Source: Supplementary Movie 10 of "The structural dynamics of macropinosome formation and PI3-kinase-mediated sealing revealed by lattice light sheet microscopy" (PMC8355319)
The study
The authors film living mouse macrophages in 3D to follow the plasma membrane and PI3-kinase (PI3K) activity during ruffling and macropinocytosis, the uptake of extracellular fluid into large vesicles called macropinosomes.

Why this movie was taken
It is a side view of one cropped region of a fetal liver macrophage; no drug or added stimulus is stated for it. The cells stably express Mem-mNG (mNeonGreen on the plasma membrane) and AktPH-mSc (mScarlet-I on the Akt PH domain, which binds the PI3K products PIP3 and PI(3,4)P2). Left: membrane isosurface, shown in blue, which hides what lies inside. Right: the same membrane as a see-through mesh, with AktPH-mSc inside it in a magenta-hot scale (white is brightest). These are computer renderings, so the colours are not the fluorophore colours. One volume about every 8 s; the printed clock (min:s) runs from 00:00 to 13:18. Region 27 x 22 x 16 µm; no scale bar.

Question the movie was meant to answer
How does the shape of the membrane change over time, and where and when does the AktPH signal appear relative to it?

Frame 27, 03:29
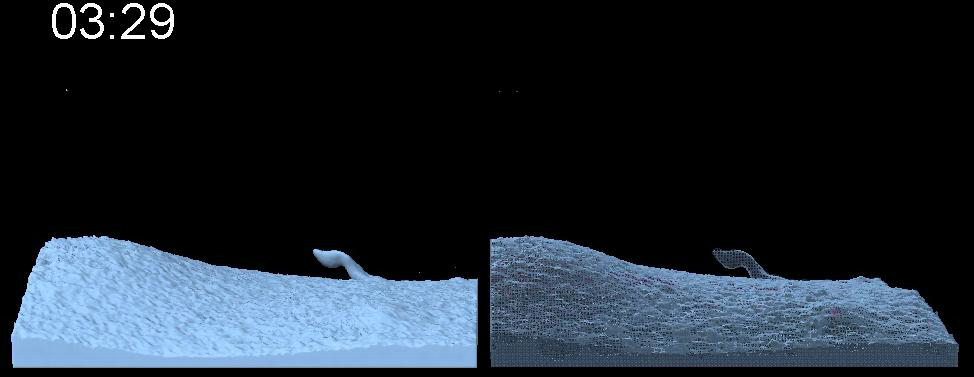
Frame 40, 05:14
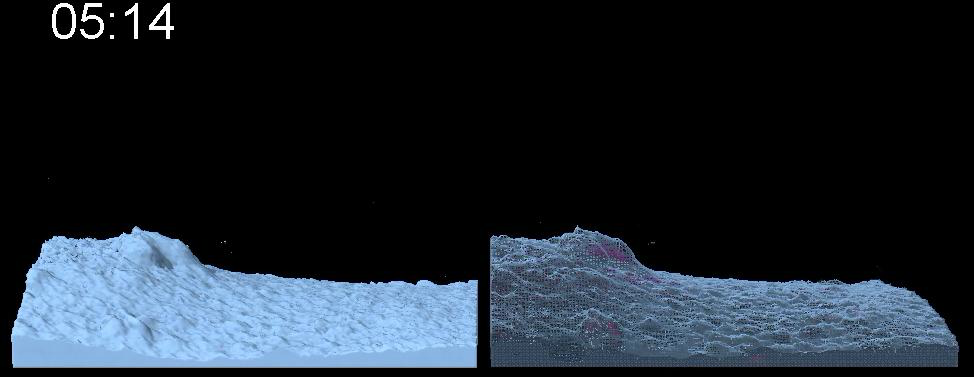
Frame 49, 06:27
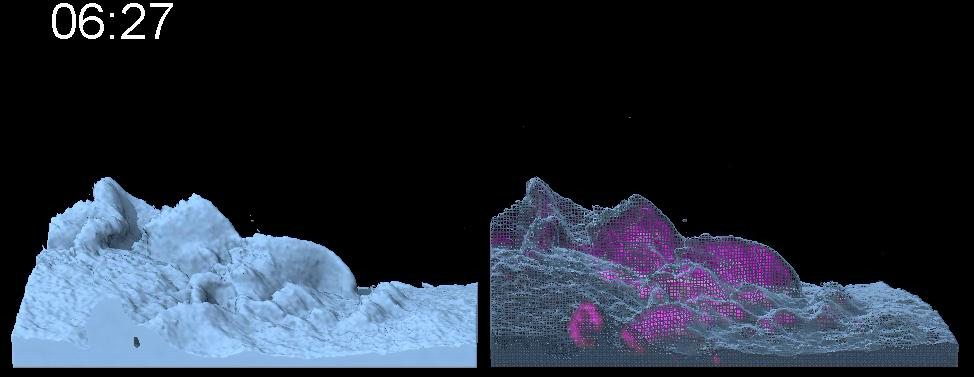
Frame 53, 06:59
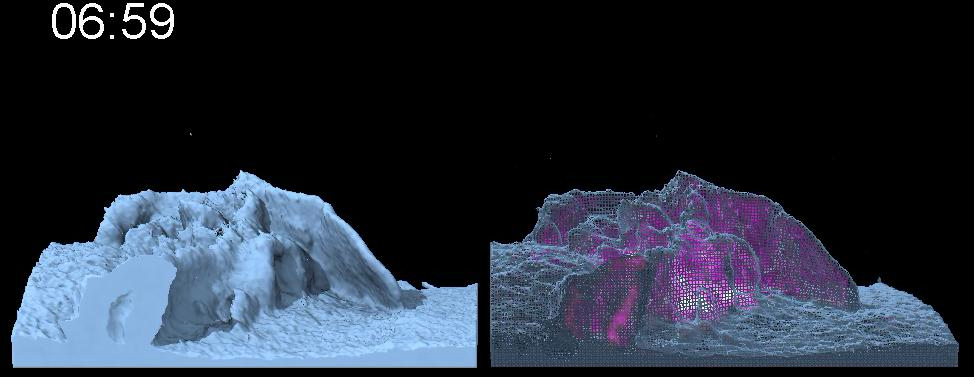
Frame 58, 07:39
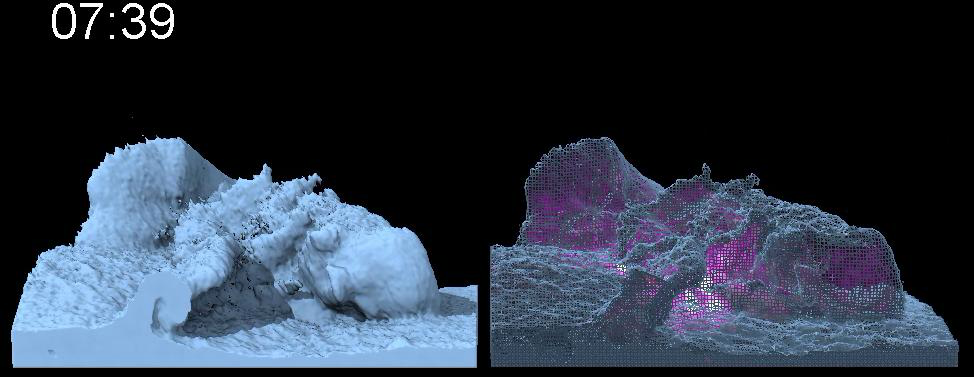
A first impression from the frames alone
Brightest AktPH appears on compact bodies about 25 s after the dome folds down, so PI3K products may peak on the vesicle rather than on the cup. Seen: AktPH rises modestly as the dome sinks at 05:06. It eases by 05:14, then compact bodies brighten from 05:30 and reach the top of the scale by 05:38. The notes report that the authors record a macropinosome at 05:06 and assign the later signal to closed macropinosomes. This is the cleanest case because few overlying ruffles were present earlier. Known: the cited earlier work placed the AktPH peak before or during cup closure. Inference: there may be two phases, a weak one tied to folding or sealing and a strong one on the vesicle. The later bodies could instead belong to an unseen second closure.

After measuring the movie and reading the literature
PI3K signal peaks after fold-down, as authors report
In one event, PI3K-product signal is weak while a small membrane dome folds down on a macrophage and flares 16 to 32 seconds later in compact bodies beside it; the paper already reports such a peak after closure, and this movie cannot show that the bodies are sealed or came from that dome.

Not testable here: whether anything sealed, and whether the bright bodies came from the dome. Both need the raw volume and a fluid-phase marker with a quencher.

What is seen, in one event. A dome rises at 04:50, folds by 05:06 and is flat by 05:22. AktPH, which reports PIP3 and PI(3,4)P2, becomes faintly visible in it. A compact body appears at 05:30 and reaches white at 05:38. In Movie 9, the same event from above, the dome's AktPH/membrane display ratio is 0.34 then 0.36, and the body's is about 2.5. The flare is therefore more than folded membrane, and the easing at 05:14 is only a plateau. The true peak is hidden by clipping from 05:38.

The link to the dome is weak. A pocket in front of it is present at 05:14 and gone at 05:22, and the body lies at that edge, which would suit sealing followed by brightening within 8-16 s. But no lumen is resolved, the body is off-centre, and a new ruffle stands over it at 05:30. A small spot at 05:22 is no help, because similar spots occur in most frames without domes. An earlier dome at 02:33 had no flare (0 of 1; no closure stated). I put origin from this dome at about 45%.

Other movies support the general phenomenon. A prompt flare after an author-stated closure occurs in 2 of 3 untreated movies. In Movie 8, rings at the base of a rising sheet brighten after closure at 01:32-01:39 and are brightest near 02:14. In Movie 3, spots brighten between 03:13 and 03:25 after closure at 03:07-03:13. Movie 5 goes against it: after closure by 03:31 AktPH falls for about four minutes, and the ring brightens only from about 08:00, to a raw level no higher than at closure. In 1 of 1 LY294002 movie there is no flare, though cell and crop differ. Movie 8 also shows that a ruffle rising over the bodies is normal, which favours ruffle-base vesicles but not this dome as their source.

The paper says this itself: AktPH is recruited early and peaks at the base of ruffles after sealing, in a heading, the Discussion and Figs 2c and 4c. Fig. 5 skips 05:22-05:55. The nearest earlier paper opened, PMC4310286, puts the PIP3 peak 20 s after ruffle closure, before or during cup closure. Part of the disagreement may be what 'closure' means (inference).

Verdict: real observation, partly supported reading, already the source paper's claim. Only the timing of one event is new.

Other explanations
(1) Bodies belong to a second ruffle or cup that rises at 05:30, sealed or not: about 40%. For: it stands over the body at 05:30, and in Movie 8 vesicles form at the base of a sheet that goes on rising. Against: body lies at the old dome's front edge, where a pocket had just vanished. This shares the post-closure mechanism but breaks the link to the 05:06 dome.
(2) Open PI3K-rich folds still joined to the surface: about 30%, overlapping (1). For: no lumen, and bright area spreads along folds by 05:47. Against: ratio of about 2.5, above the dome footprint's 0.3-1.0 up to 05:38; but that footprint value reaches 1.8 by 06:03 as folds and bodies mix.
(3) Projection of stacked folds: about 10%. Against: membrane signal does not rise in proportion (43-53 on the bodies, 50-57 on the footprint), and two viewing angles agree.
(4) Bleaching, drift, spliced frames: below 2%.

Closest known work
Nearest: PMC8355319 (source, opened). Same: weak-to-strong AktPH with the peak after sealing at the ruffle base, from 122 formations. Differs: does not time this event. PMC4310286 (Yoshida 2015, opened at passages): macrophages given M-CSF; PIP3 (BtkPH) peaks 20 s after ruffle closure and is placed before or during cup closure. Same: a short delay of similar size after a fold closes. Differs: peak assigned to the cup. PMC4179697 (Egami 2014 review, opened at passages): PI(3,4)P2 appears as PIP3 disappears; levels inside cups exceed those in ruffles. AktPH sees both lipids. PMC7614961 (Dictyostelium cups; only the search listing, not opened). Left as new: only the timing of this one event and its ratio plateau before the flare.

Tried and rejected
Panel registration by correlation failed (best offsets at or near the search edge, r 0.36-0.49), so positions were compared within one panel. Maximum red in the mesh view is dominated by mesh lines. The easing at 05:14 was rejected as a real fall. The 05:22 spot was first taken as the start of the flare and is now dropped. Size-dependent delay was considered from Movie 5 and dropped: one large vesicle. In Movie 5 the late ring is not brighter than at closure in raw display (95th percentile 109 against 112 at 03:24 and 119 before it); it is higher only relative to membrane, which fell from 156 to about 106.

